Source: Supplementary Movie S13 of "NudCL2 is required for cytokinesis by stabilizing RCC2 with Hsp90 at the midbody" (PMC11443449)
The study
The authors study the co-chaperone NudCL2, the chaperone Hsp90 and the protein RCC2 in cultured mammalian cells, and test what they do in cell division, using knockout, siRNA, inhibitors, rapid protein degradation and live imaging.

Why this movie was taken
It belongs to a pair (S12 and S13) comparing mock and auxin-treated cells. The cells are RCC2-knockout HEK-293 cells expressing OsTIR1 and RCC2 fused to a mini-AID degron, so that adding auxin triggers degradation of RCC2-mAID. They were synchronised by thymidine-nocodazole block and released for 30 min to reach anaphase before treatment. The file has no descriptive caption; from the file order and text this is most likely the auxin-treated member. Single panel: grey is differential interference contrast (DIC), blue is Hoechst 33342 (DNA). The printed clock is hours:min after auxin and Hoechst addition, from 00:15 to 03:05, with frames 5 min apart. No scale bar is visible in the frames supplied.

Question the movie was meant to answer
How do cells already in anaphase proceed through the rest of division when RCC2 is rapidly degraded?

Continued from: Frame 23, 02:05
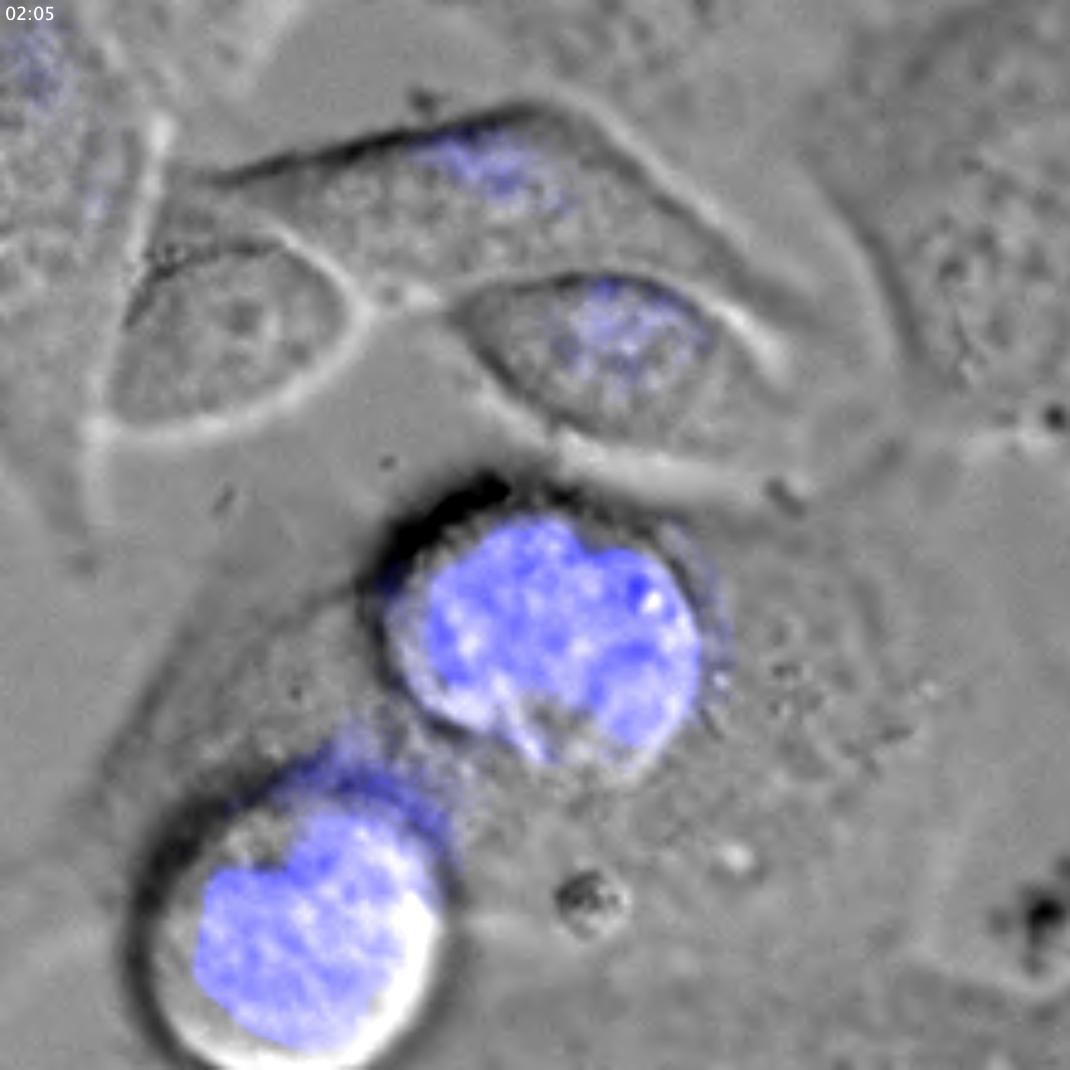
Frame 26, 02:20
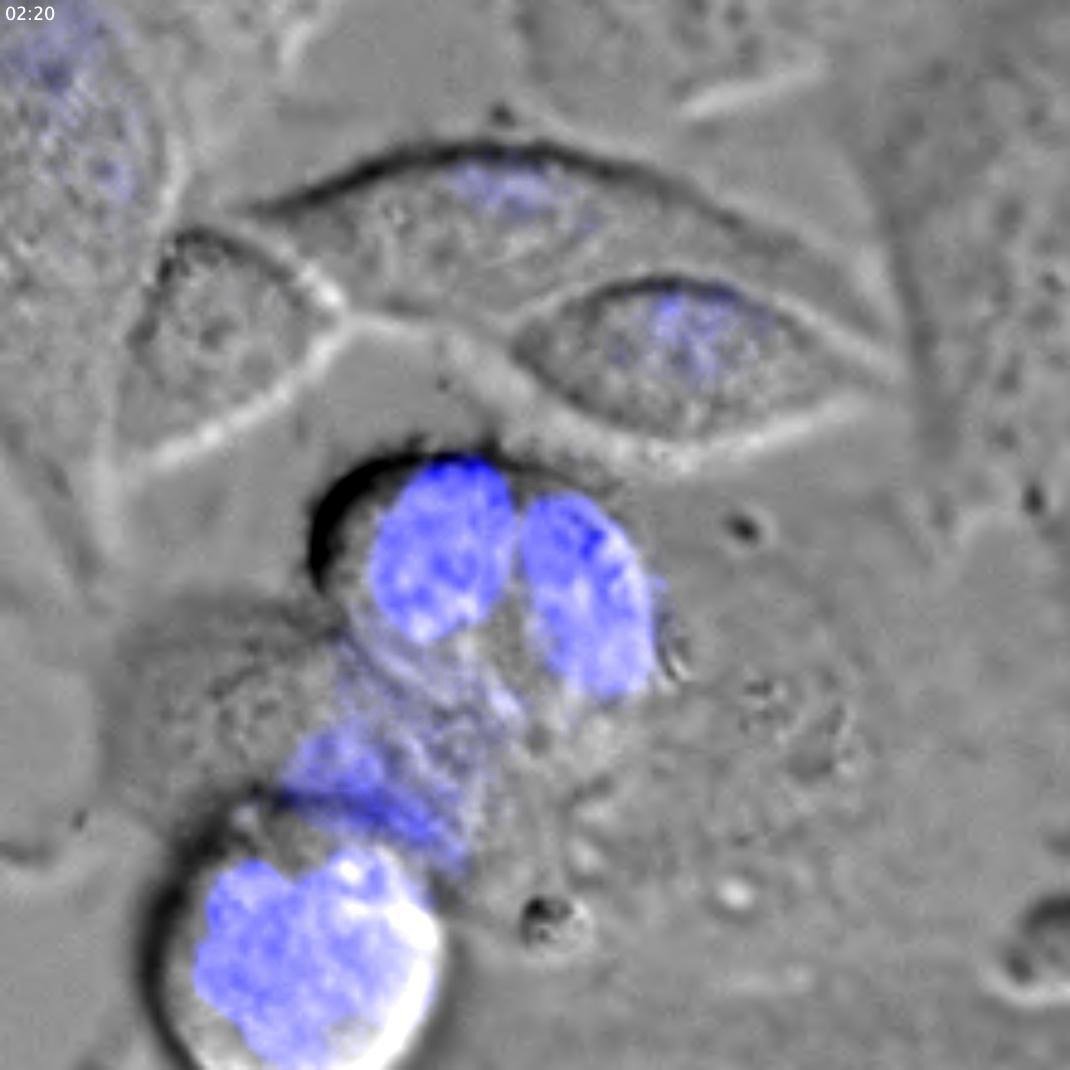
The central cell now shows two separate, smooth-edged oval nuclei side by side, as expected for a binucleate cell after furrow regression. The joined lobes barely changed until 02:10. Their notch and hollow then deepened toward each other, and by 02:20 a narrow gap divided them. Hoechst stayed strong in both, and the neighbours did not dim, so unlike at 01:40 this gap is not just weak signal. It supports two abutting nuclei over nuclear fusion. Their even ovals suggest re-formed envelopes, though no envelope is labelled.

The cell has not clearly spread. Its steep cortex persists on the outer side, while the rim facing the large round neighbour is faint against the granular layer of the cell beneath. A bright fold still marks that margin, in line with the gap between the nuclei. It could be a scar of the regressed furrow or the place where two overlapping daughters meet. I see no boundary running on from it between the nuclei, so a binucleate cell remains the better reading.

The Hoechst patch formed a distinct body by 02:15, which strengthens the case for an underlying nucleus.

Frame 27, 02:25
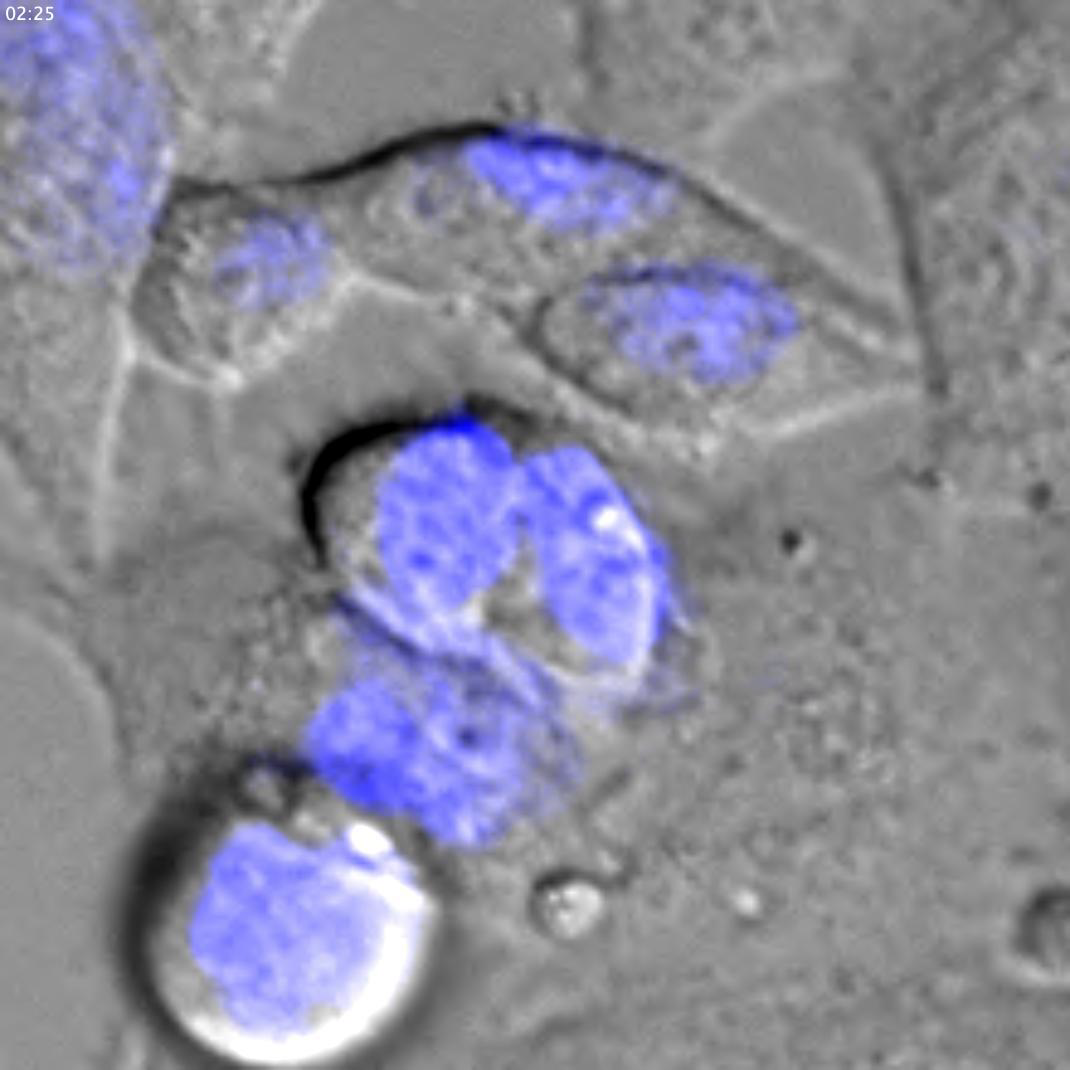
The central cell probably still holds two abutting nuclei in one body, and it has not spread. The margin facing the large round neighbour is a distinct edge closing below both nuclei. That edge dips inward at a small cusp in line with the space between the nuclei, where a fold runs outward over the cell beneath. The cusp may be the last trace of the regressed furrow, but it is also where two overlapping daughters would meet. No boundary runs from it between the nuclei through the cytoplasm they enclose, which favours a binucleate cell after furrow regression.

The nuclei touch again at one end, but Hoechst also rose in the neighbours, so brighter signal may have closed the narrow gap. Their separate oval outlines persist, arguing against nuclear fusion.

The Hoechst body below now has a broad, lobed outline with a nucleolus-like dark spot, strengthening the case for an underlying interphase nucleus, or two overlapping ones. In the cell beside the elongated neighbours, a pointed margin has rounded up, probably because an adhesion released.

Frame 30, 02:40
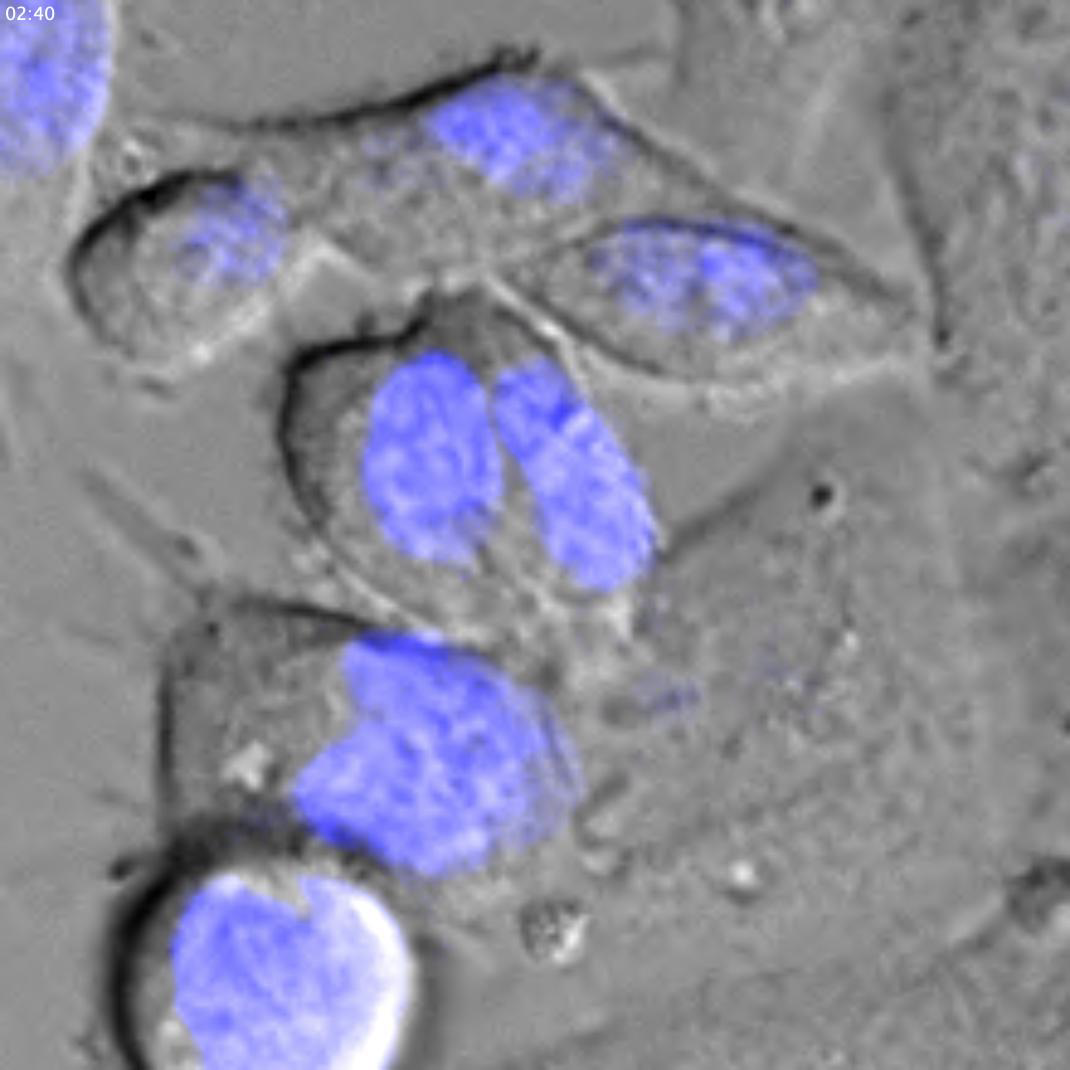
The central cell is now spreading, and it does so as one body carrying two nuclei, which strengthens furrow regression into a binucleate cell. From 02:30 its steep, rounded rim thins, and by 02:40 it has an angular outline with a lobe reaching the elongated neighbours, probably actin-driven protrusion anchored by new adhesions as cortical tension falls. This late spreading argues against a lasting mitotic-exit arrest.

The nuclei have become smooth, separate ovals, almost touching at one end, supporting re-formed interphase nuclei over fusion. The cusp in the lower margin has smoothed out. A faint dark line leaves the space between the nuclei, but it is far weaker than the edges against neighbouring cells, so cytoplasmic texture or a surface crease is likelier than a boundary; overlapping daughters remain possible. The outer margin is notched over one nucleus rather than between them, so that probably marks uneven protrusion.

The flat cell below has pulled its margin in, leaving thin strands that are probably retraction fibres. Its own outline now encloses the lobed Hoechst body, confirming a neighbour's nucleus, or two overlapping nuclei. The small cell at the end of the elongated pair has also become steeper-edged while its contact with the large cell beside it loosened.

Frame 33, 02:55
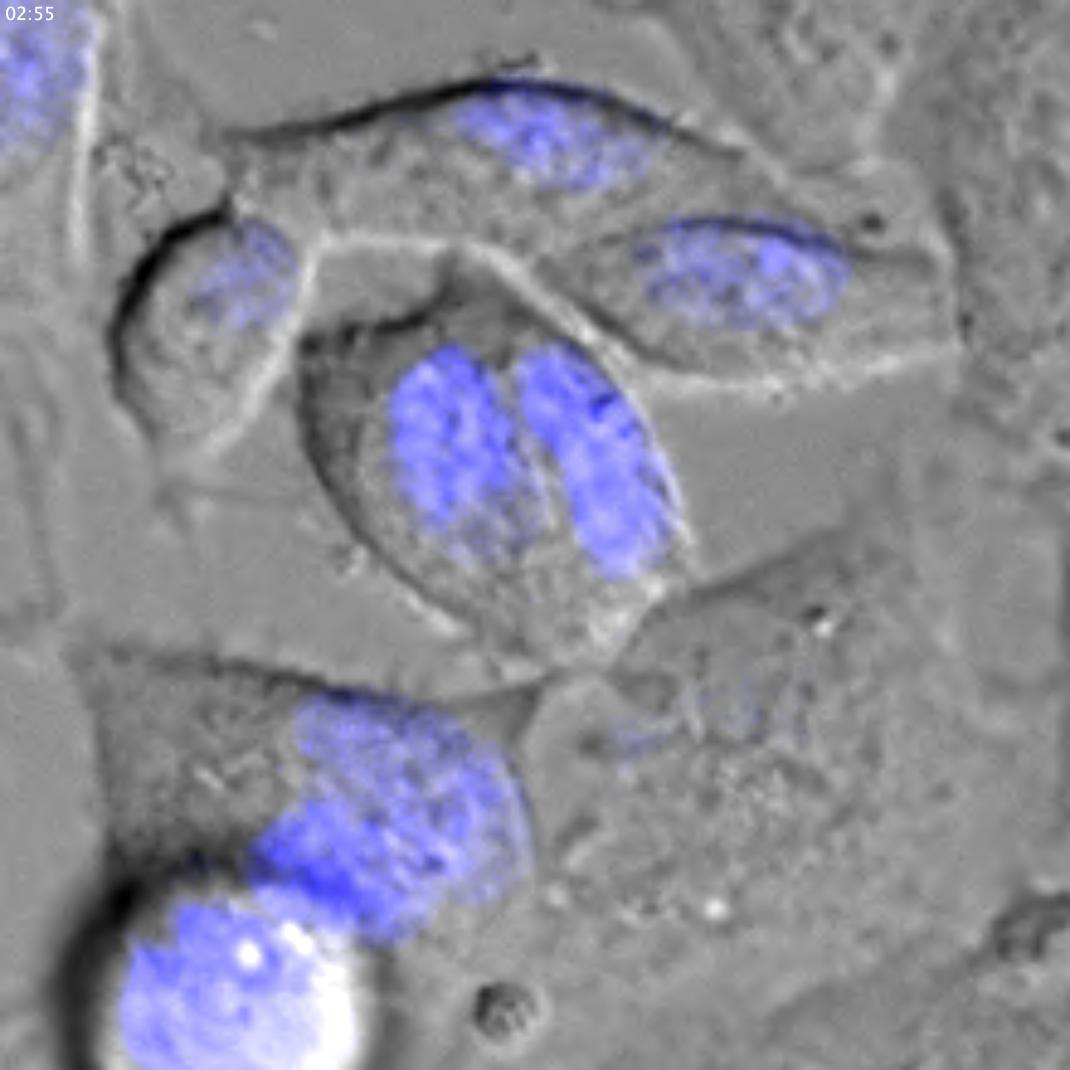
The central cell keeps spreading as one unit with two nuclei, so a binucleate cell from furrow regression is still the best reading almost three hours after auxin. Its outline has smoothed into a teardrop that encloses both nuclei and tapers to a point touching the flat neighbours. Protrusion and adhesion at that tip probably pull the body out.

The nuclei now lie nearly parallel, with a narrow gap along their length, which supports two separate nuclei over fusion. The gap may be exaggerated, because Hoechst also weakened in several neighbours. A pale line runs within it. This is most likely the DIC edge of a nucleus, but it could be a remnant boundary between overlapping daughters; I cannot follow it from margin to margin.

The flat cell below has separated from the central cell, exposing bare substrate and leaving contact near a pointed corner, probably as both cells pull on their adhesions. The small cell of the elongated group has become longer and grown a tapered end, so the steeper edge at 02:40 did not lead to lasting rounding.

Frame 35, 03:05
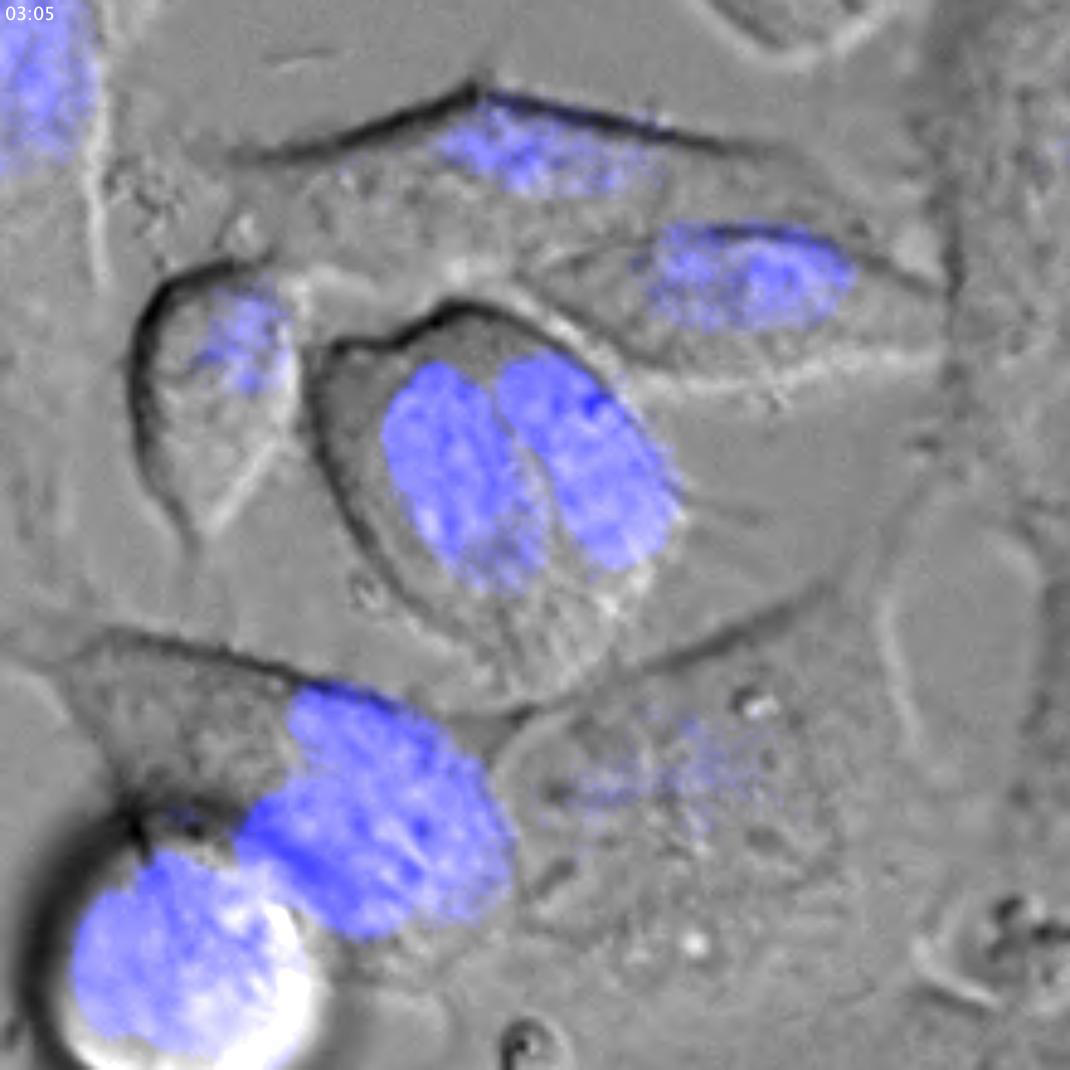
The central cell ends the movie, 3 h 05 min after auxin, as what is most likely a single binucleate cell. One continuous outline encloses two smooth oval nuclei, close together at one end and diverging at the other, where shared granular cytoplasm shows no boundary reaching the margin. The pale line between them persists but stays within the gap, so a nuclear edge remains likelier than a membrane, although overlapping daughters are not fully excluded. The nuclei look plumper, but Hoechst also rose in neighbours, so I cannot claim growth.

The cell's tapered tip has blunted, and fine fibres, probably retraction fibres, now cross the bare substrate on one side. Adhesions there have probably loosened, so the spreading I described at 02:55 was not a steady pull.

Overall, chromosomes separated and the furrow ingressed, but the division probably failed before abscission. In the companion movie, presumably the mock-treated cell, the furrow also formed by 00:20, but the daughters spread apart with one main nucleus each, a thin strand still joining them at 03:05. That contrast fits RCC2 supporting late cytokinesis rather than furrow ingression. Yet it is one cell against one, and RCC2 loss is not imaged, so cause is not established.

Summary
A dividing cell separates its chromosomes, then a central spindle and RhoA-driven actomyosin ring pinch it in two. The resulting bridge must stay stable until abscission cuts it; septins, for example, help anchor the ingressed furrow there (PMC12886786). Here the central cell began in late anaphase (00:15), with two compact chromatin masses and a shallow dent. By 00:20 a deep furrow had formed, with cortical blebbing that ended by 00:25. The daughters then pressed together and turned relative to each other, keeping a boundary until 00:55, while both chromatin masses grew by about a third or more between 00:40 and 00:50. The boundary weakened at 01:00 and was largely lost by 01:05, and from 01:15 one rounded outline enclosed both masses. The furrow probably regressed, although a cusp between the nuclei at 02:25 means overlapping daughters are not fully excluded. The chromatin looked like a joined horseshoe at 01:25, but resolved into two smooth ovals by 02:20, favouring abutting nuclei over nuclear fusion. The cell spread as a unit from 02:30 and ended at 03:05 most likely binucleate. Spindle, ring, envelope and RCC2 were not imaged.

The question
The movie answers partly. After auxin, this anaphase cell finished separating its chromosomes and ingressed a furrow (00:15 to 00:20), but then probably failed cytokinesis. Its boundary persisted at 00:45, was largely lost by 01:05, and one outline enclosed joined chromatin at 01:25. Two nuclei without a visible boundary reaching the margin at 02:20 and 03:05 support a binucleate outcome. In the companion movie S12, presumably mock, a cell furrowed at the same clock time (00:20), but its daughters were elongating from 00:35, spread apart, and remained two cells joined by a thin strand at 03:05. If S12 had the same synchrony and dye, nocodazole or Hoechst phototoxicity alone is a less likely cause. The contrast suggests that RCC2 is needed to keep the furrow or bridge stable before abscission, rather than to start ingression. Cause is not established: this is one cell per condition, the treatments are inferred and RCC2 loss is unseen. Counts of many cells are needed.

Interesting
1. The daughters stayed apart for roughly 40 min after ingression before the boundary failed. The ring or bridge may lose its membrane anchorage late, or RCC2 may need that long to fall. The timing is moderately certain, the cause a guess. Image RCC2-mAID-GFP with anillin, MKLP1 and a membrane marker, adding auxin at different anaphase stages.

2. The central cell stayed rounded until about 02:30, whereas the presumed mock daughters were elongating from 00:35. In the same field, two neighbours whose chromatin plates faced each other at 00:20, probably sisters already cleaved, spread as separate single-nucleus cells by 00:55 and 01:45. RCC2 loss may therefore spare divisions past a certain stage, or the central cell's slow spreading may follow from its failed division. RCC2 has also been reported to limit Rac1 and Arf6 in migrating cells (PMC4510650). Confidence is low, because the neighbours' earlier history is unseen. Time respreading in mock, auxin and otherwise-induced binucleate cells, by stage at auxin addition, with Rac1 sensors and paxillin.

3. The large round neighbour never visibly divided or spread through 03:05. It could be arrested in mitosis, poorly released from nocodazole, or dying. Its persistence is clear, its state uncertain. Test with cyclin B1 and tubulin reporters and a caspase dye.

